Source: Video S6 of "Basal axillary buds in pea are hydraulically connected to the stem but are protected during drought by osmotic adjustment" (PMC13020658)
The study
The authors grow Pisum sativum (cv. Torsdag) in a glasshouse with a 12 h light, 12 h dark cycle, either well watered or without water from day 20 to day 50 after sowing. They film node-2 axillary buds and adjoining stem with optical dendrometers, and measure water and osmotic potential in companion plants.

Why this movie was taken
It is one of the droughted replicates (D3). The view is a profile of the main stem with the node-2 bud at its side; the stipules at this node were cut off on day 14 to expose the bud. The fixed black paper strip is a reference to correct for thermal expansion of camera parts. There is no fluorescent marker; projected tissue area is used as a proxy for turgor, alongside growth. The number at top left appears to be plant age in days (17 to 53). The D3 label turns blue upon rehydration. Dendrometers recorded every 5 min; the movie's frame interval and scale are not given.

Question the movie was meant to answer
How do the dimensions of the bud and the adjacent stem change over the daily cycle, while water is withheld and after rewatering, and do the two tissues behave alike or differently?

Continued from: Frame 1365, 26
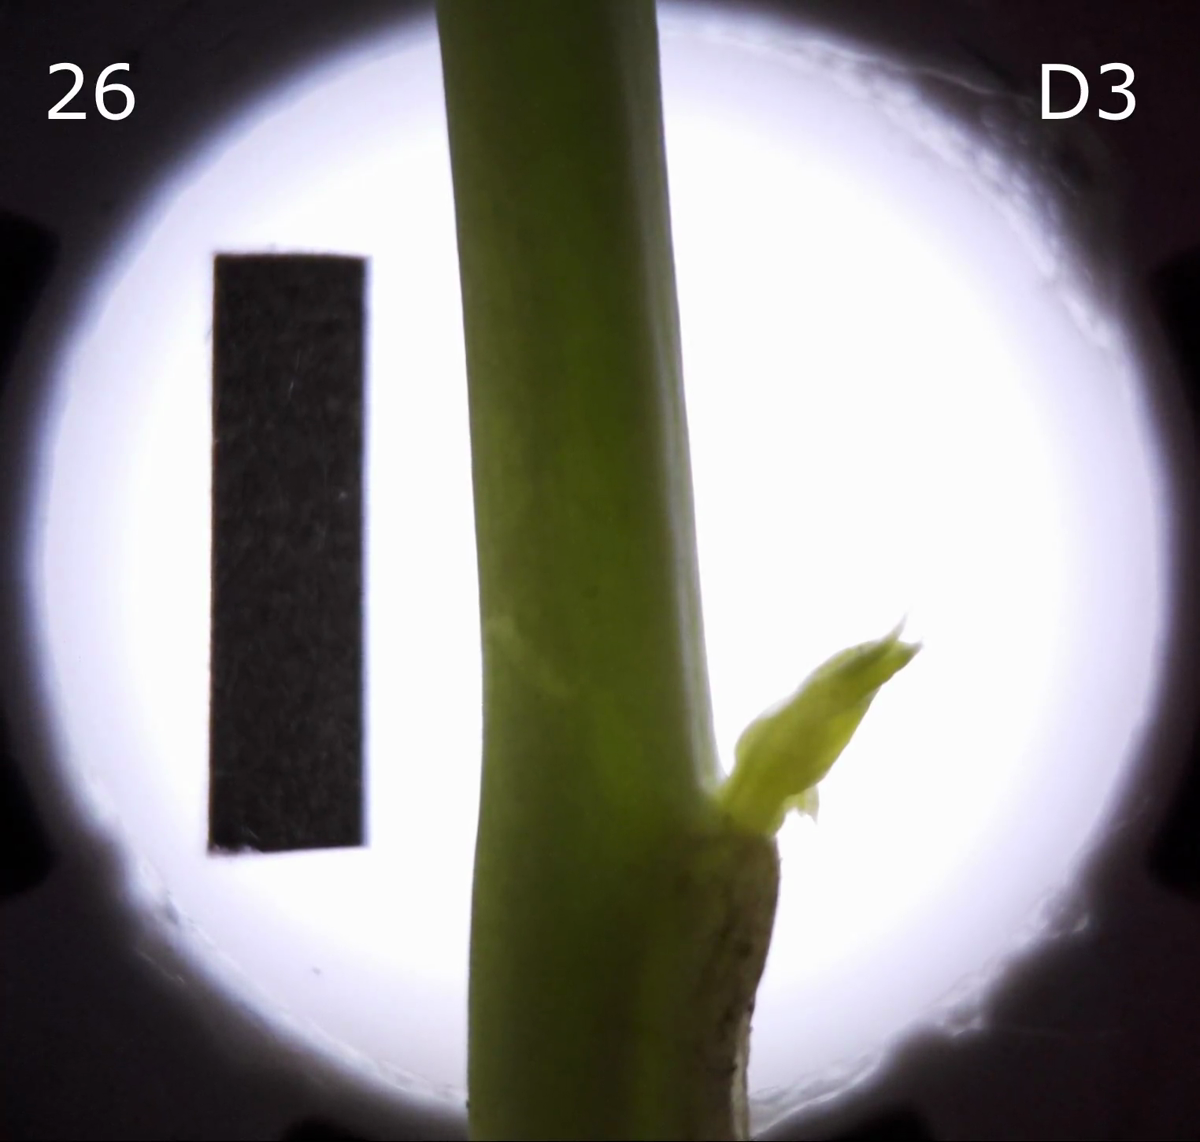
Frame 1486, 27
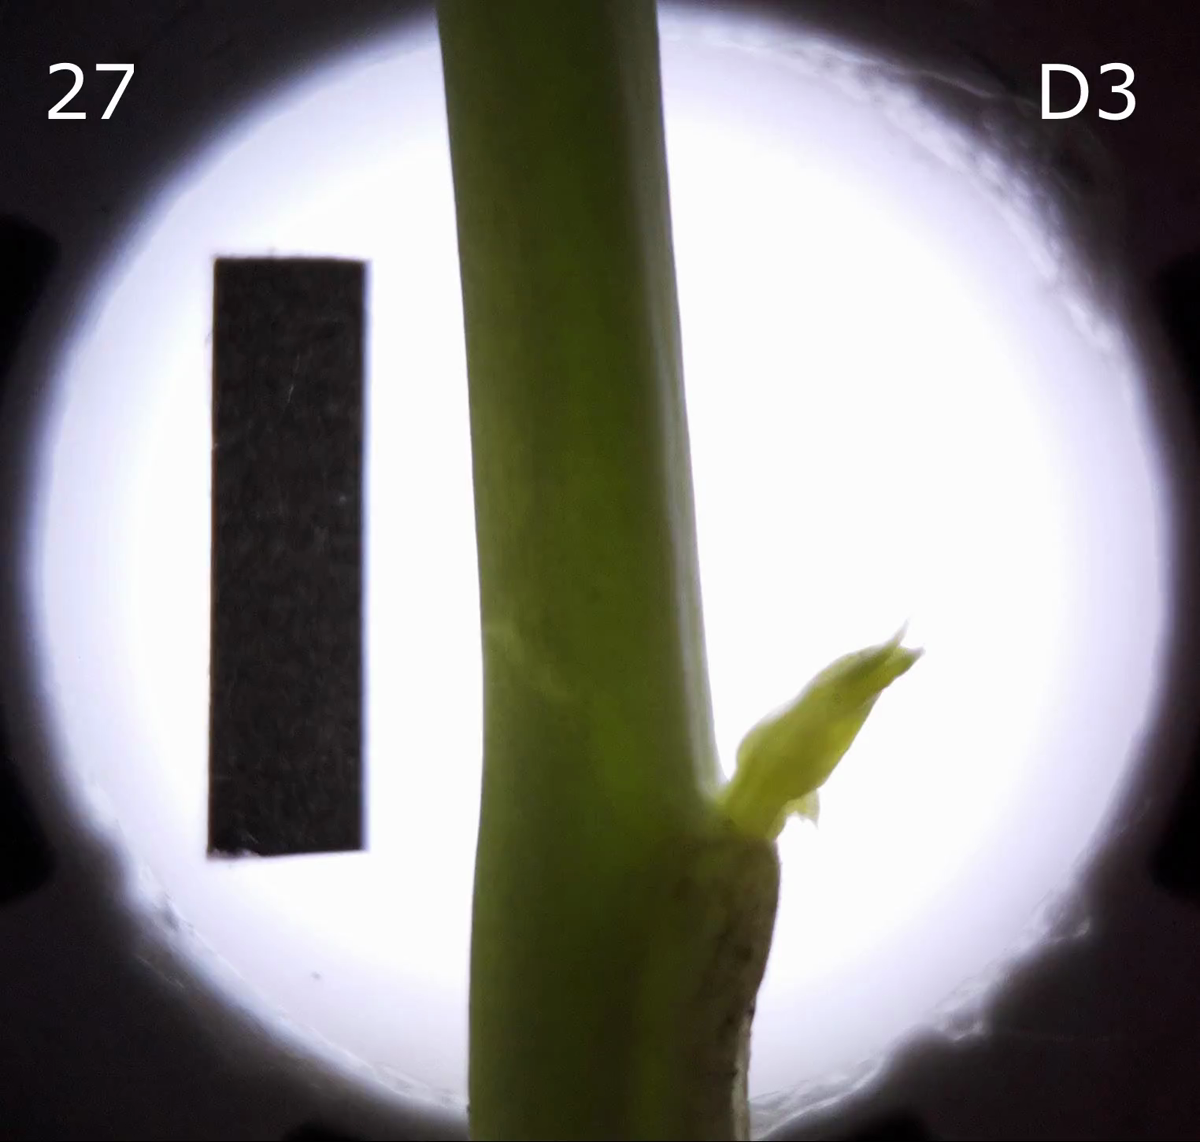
The stem is in its daytime low on day 27, a week after watering stopped, with its slow growth continuing underneath. Compared with the preceding night, the stem is about 0.7-1% narrower through the presumably lit half-day, and the bud's profile is about 1% smaller, while both also move slightly downward with the reference strip, which is camera drift. Because this view falls in the day and the previous one near a night, the stem looks unchanged; night against night it has widened by about half a percent.

Transpiration is therefore still drawing modestly on water stored in living cells, and night-time uptake still restores it and leaves a surplus for growth. Soil reserves and probably some stomatal restraint keep the plant supplied. The bud keeps its angle and closed leaves and ends no longer than before. Solute accumulation could help it hold water, but the osmotic measurements from companion plants would be needed to show that. Its arrest alongside a growing stem still fits apical dominance better than shortage of water.

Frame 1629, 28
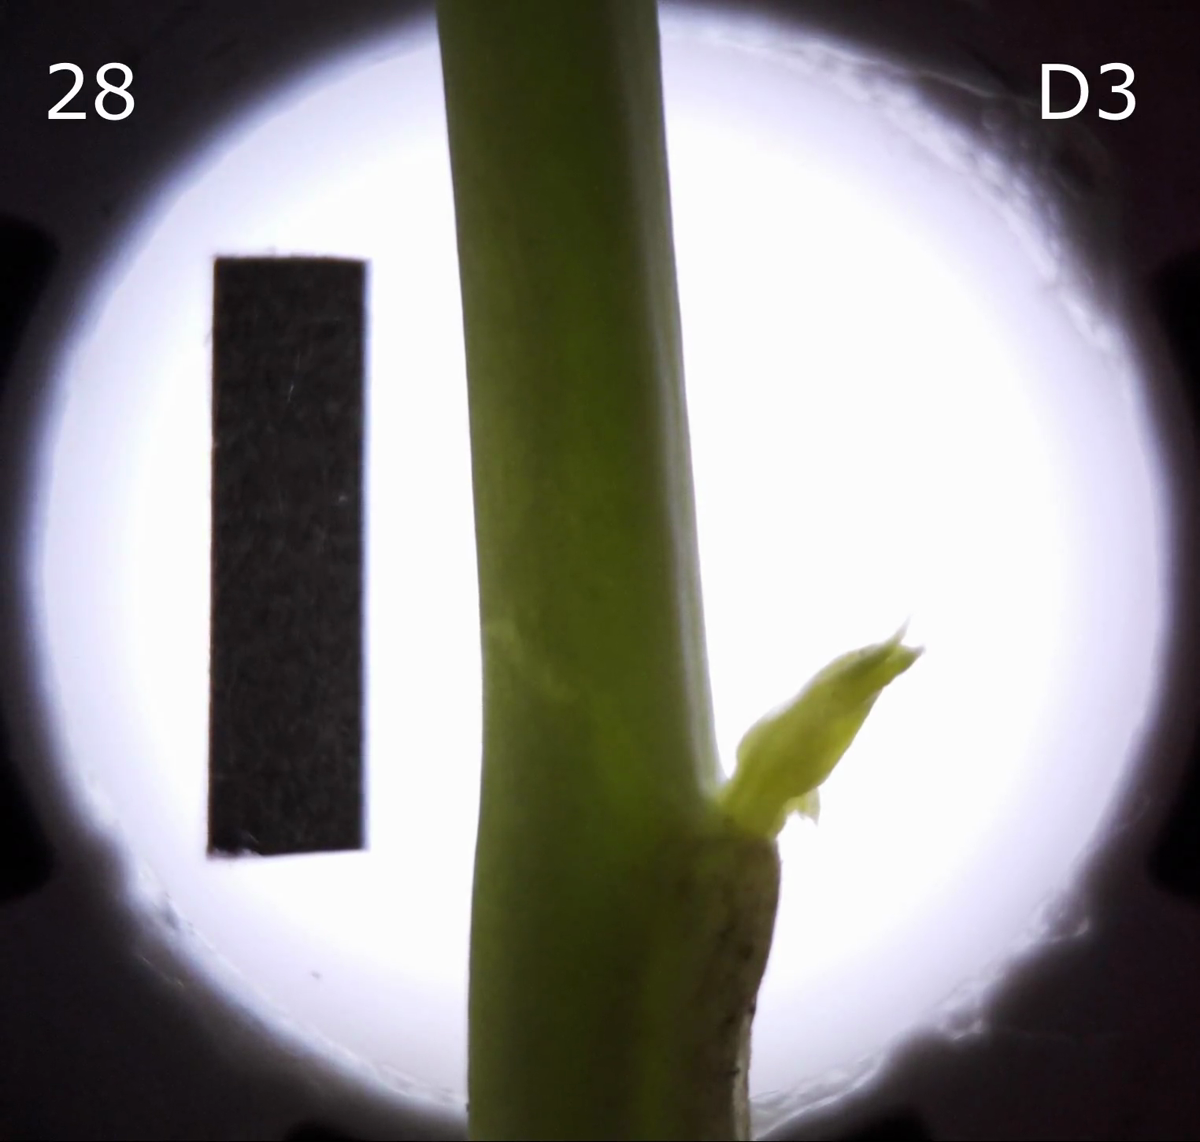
The stem has grown a little wider again by day 28, the eighth day without watering, and the bud has not. From late day 27 through day 28 the stem gains about half a percent at comparable times of day, keeping its smooth outline, while the bud keeps its length, angle and closed leaves.

The interval spans a night and a day, and both organs follow it. The stem refills overnight, then narrows by about 0.6-1% through the presumably lit half of day 28; the bud's profile falls by about 1.3% at the same time. The reference strip drifts and returns on the same schedule but looks slightly wider by day, so it cannot produce the shrinkage. Water drawn from living tissues by day is therefore being replaced at night. Soil reserves and stomatal restraint probably still suffice, although stiff stem walls could hide some further fall in turgor. The bud fails to add length although it recovers each night beside a growing stem, which again fits dormancy under apical dominance.

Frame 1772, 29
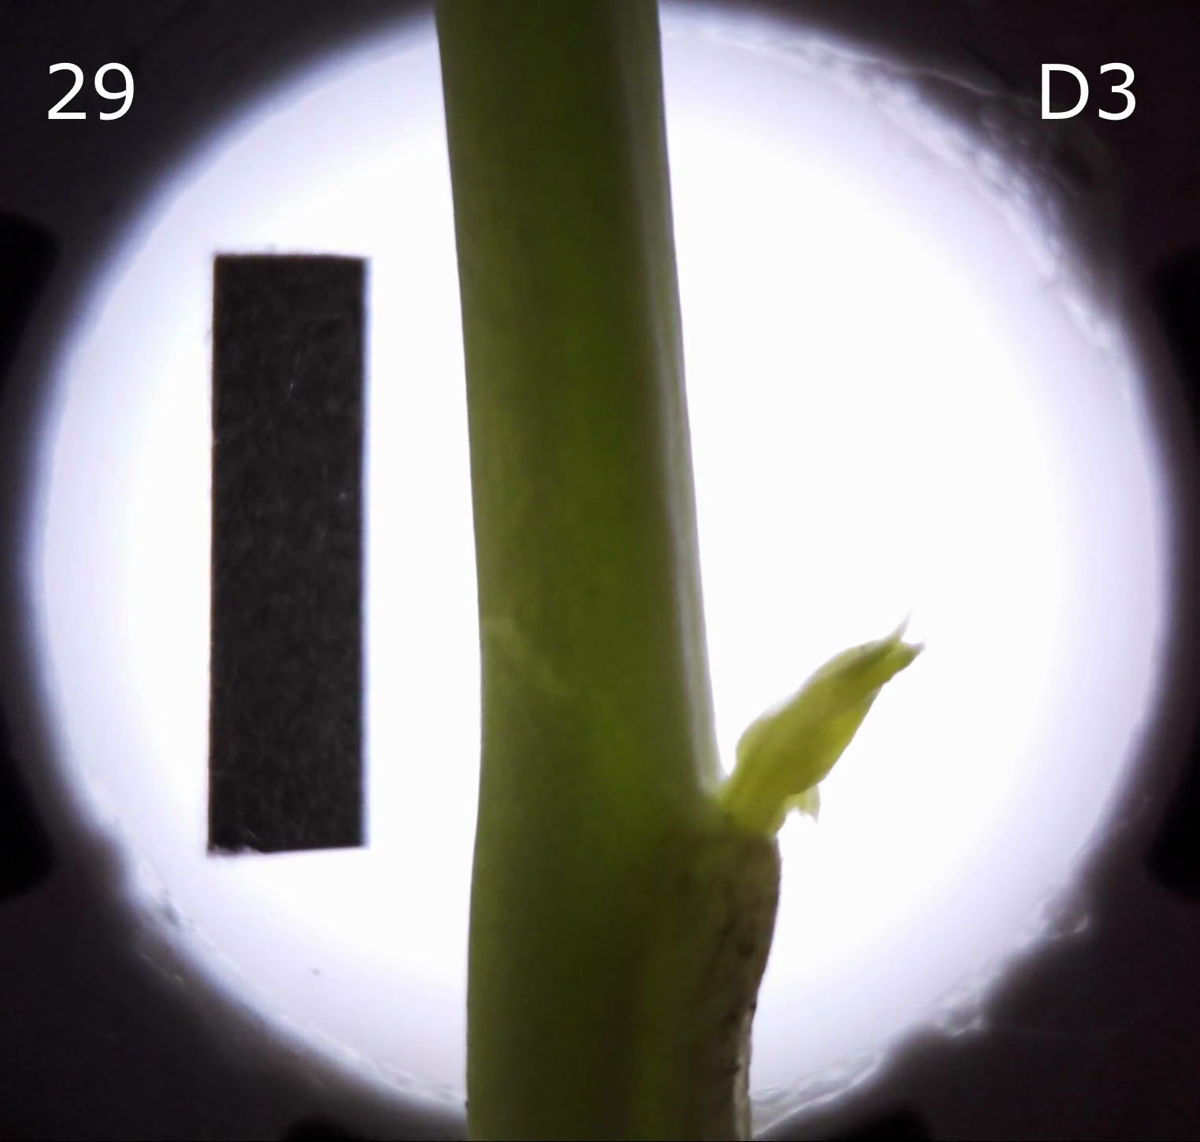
The stem is still thickening on day 29, nine days after watering stopped. From day 28 into day 29 its night-time width rises by about half a percent, and the bud keeps its length, angle and closed leaves. Through the presumably lit half of day 29 the stem narrows by roughly 0.6-1.2% and the bud's profile shrinks by about 1.5%, and both are refilled by the evening.

Any lasting deficit is therefore still too mild to stop radial growth. Growth is a sensitive indicator: cell walls extend irreversibly only while turgor exceeds a critical value (PMC12656177), so a stem that still widens keeps its turgor above that value for part of each day. The bud, fed by the same vascular system and shrinking and refilling in step with the stem, probably has adequate water too. Its arrest dates from before watering stopped, and apical dominance remains the simplest explanation.

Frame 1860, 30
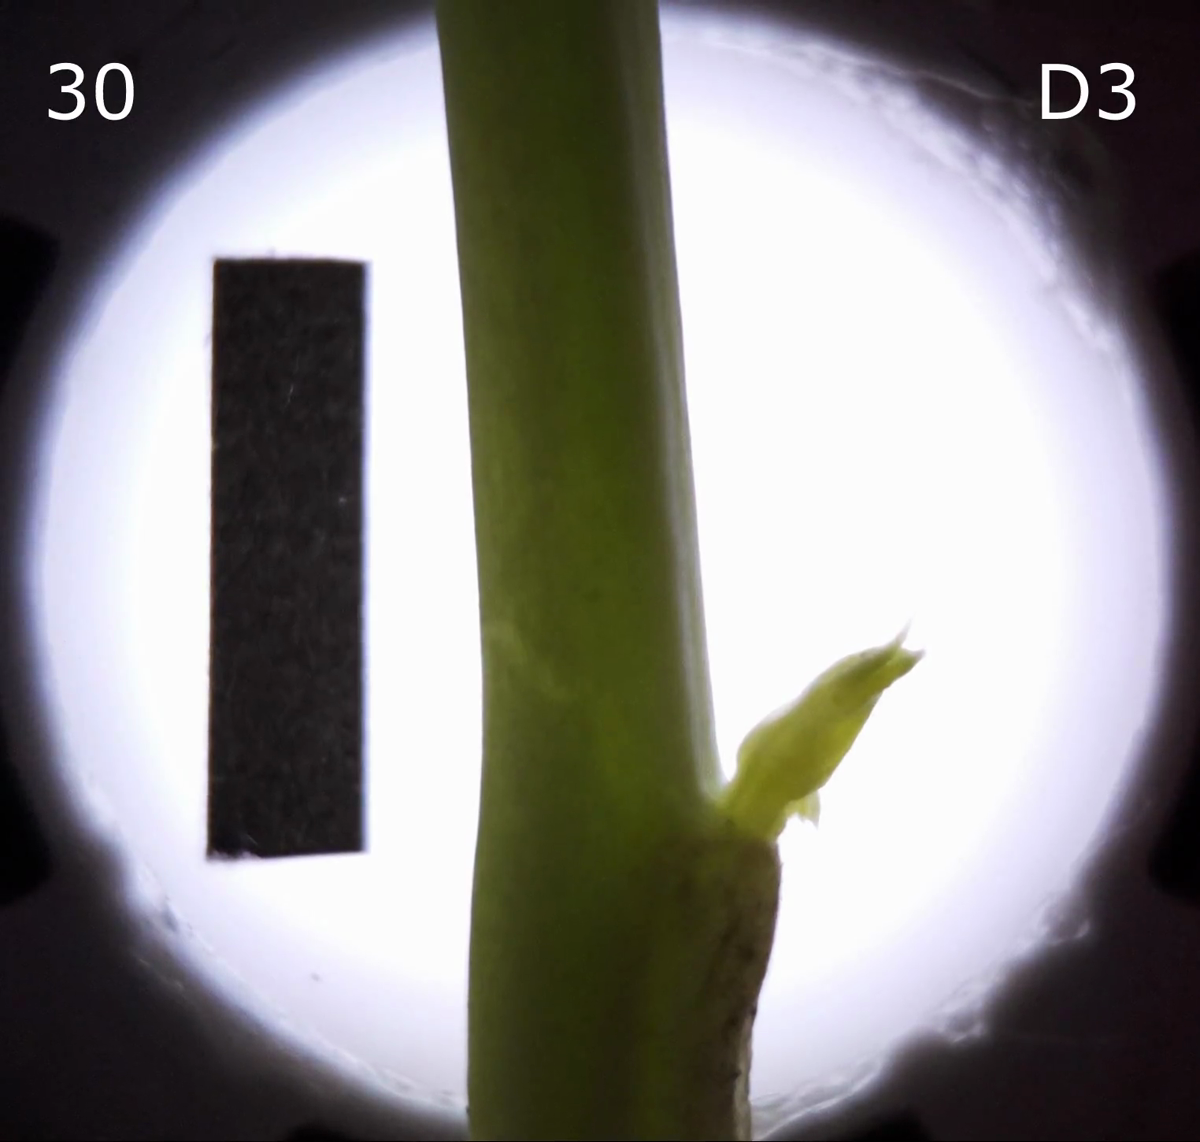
The stem and bud both give up a little water in the daytime of day 30, ten days after watering stopped. From the night into midday the stem above the node narrows by about 0.5-1.5%, and the bud's profile shrinks by nearly 2% and its length by about half a percent. The reference strip drifts downward at the same time but does not narrow, so the shrinkage belongs to the plant.

A loss of this size and timing is an ordinary daily contraction, only marginally deeper than those of the previous days: transpiration raises xylem tension, and water leaves living cortex, pith and bud cells. The preceding night's stem width was the largest so far, so there was no standing deficit at the start of the day. Refilling tonight would confirm that the roots still find enough water. The bud loses at least as large a fraction as the stem, so it is not buffered from stem tension; its thin-walled young tissues probably shrink more for the same fall in turgor.

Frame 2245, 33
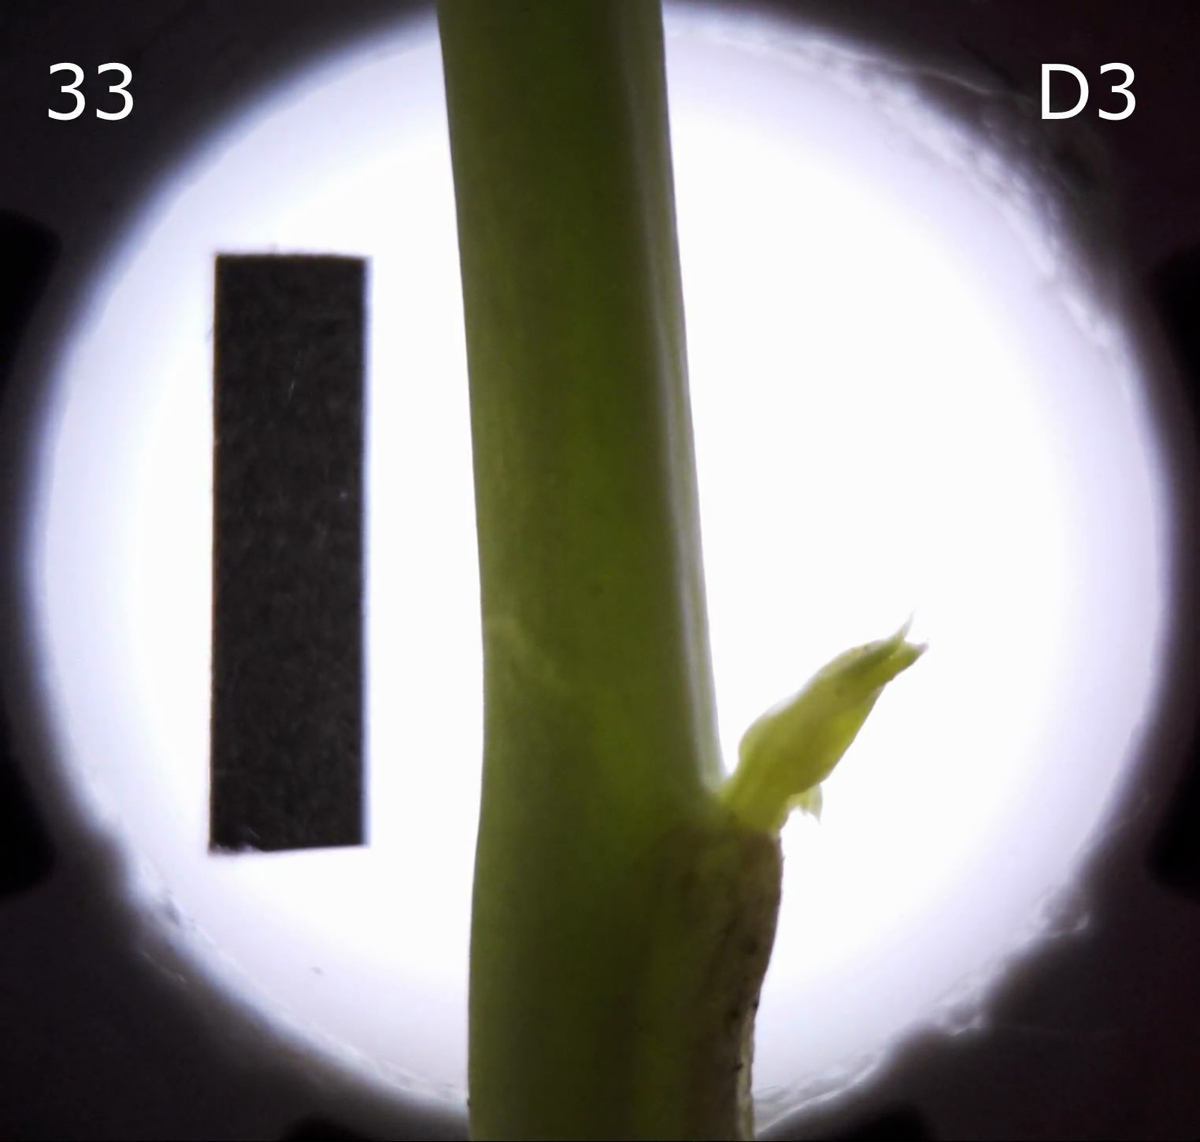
The stem's slow thickening comes to an end between days 30 and 33, thirteen days after watering stopped. Its daytime loss of day 30 was fully refilled, and its night-time width rose a little further on days 31 and 32, then no more on day 33. Radial growth had run at roughly half a percent a day, so this plateau is probably the first visible sign that soil drying is limiting turgor for wall extension, although normal maturation of the stem could contribute.

The bud keeps its closed leaves and angle and is, if anything, very slightly shorter than on day 30. Both organs still shrink by day and refill by night. The stem's daily swing stays near 1%, whereas the bud's grows to about 2%, as if daytime tension were pulling more water from its soft tissues. Refilling is still nearly complete, so any deficit is mild. Since the two swing in phase, the bud shares the stem's water status; its arrest, which predates the dry period, still fits apical dominance.

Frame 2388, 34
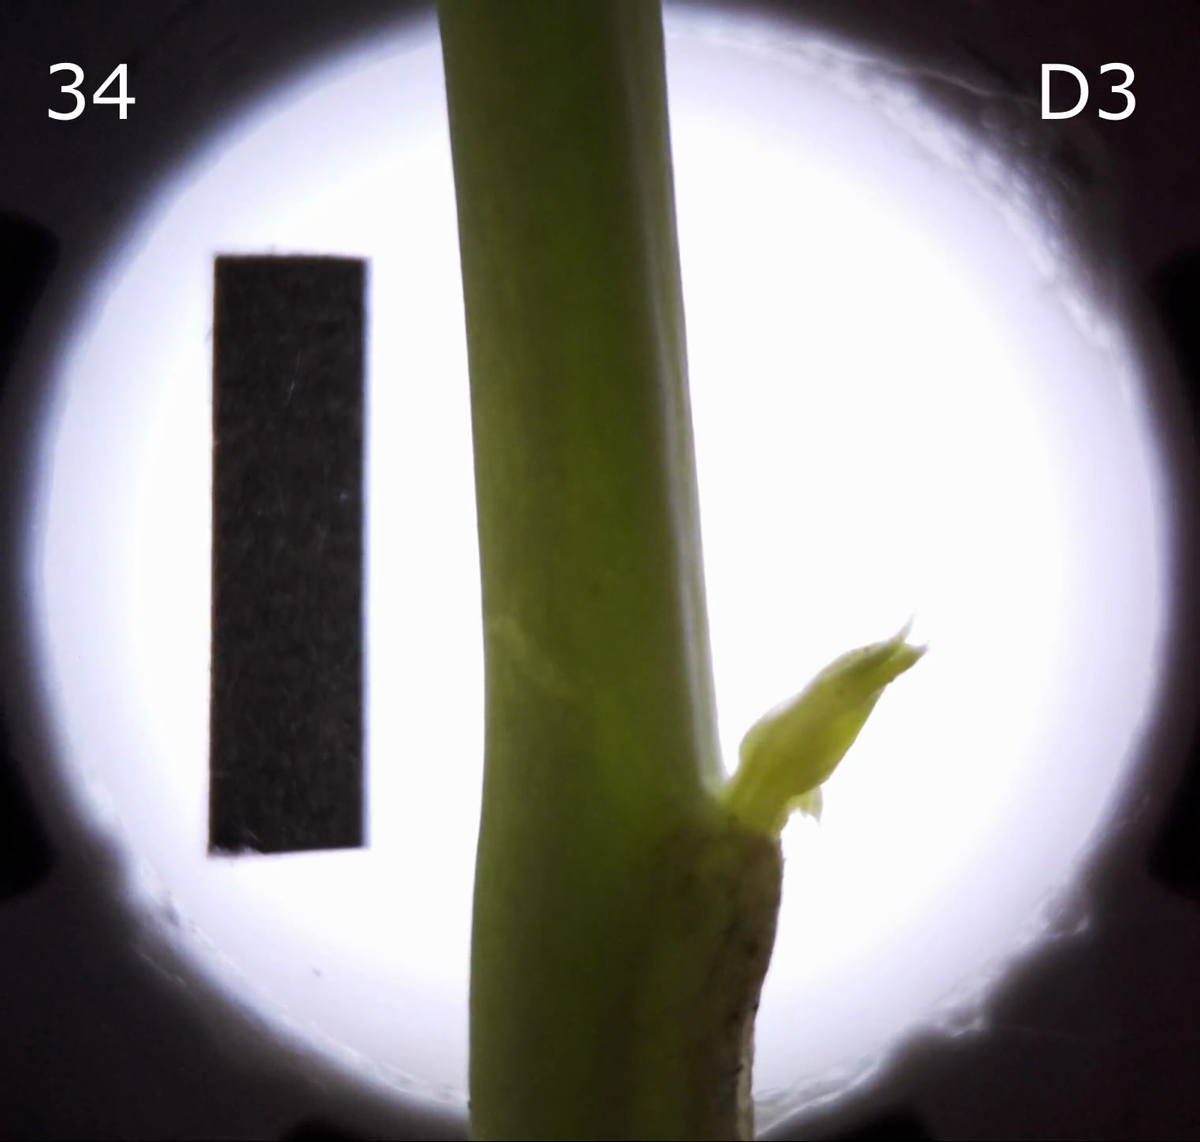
The stem begins to lose ground on day 34, two weeks after watering stopped. It narrows by about 1% through the presumably lit half of day 33 and refills overnight, but not quite fully: its night-time width is about 0.4-0.6% below the previous night's, the first drop after a long rise. The loss is tiny and needs further nights to be sure, but its direction fits roots that can no longer quite replace each day's transpiration from drying soil.

The bud shrinks by about 2% in the same daytime and recovers in step, keeping its length, angle and closed leaves. It is therefore neither isolated from the stem's tension nor, so far, showing a larger standing deficit than the stem. Stomatal restraint probably slows the loss, and stiff walls could hide a larger fall in turgor. The bud's continued arrest fits apical dominance, now possibly reinforced by drying soil.

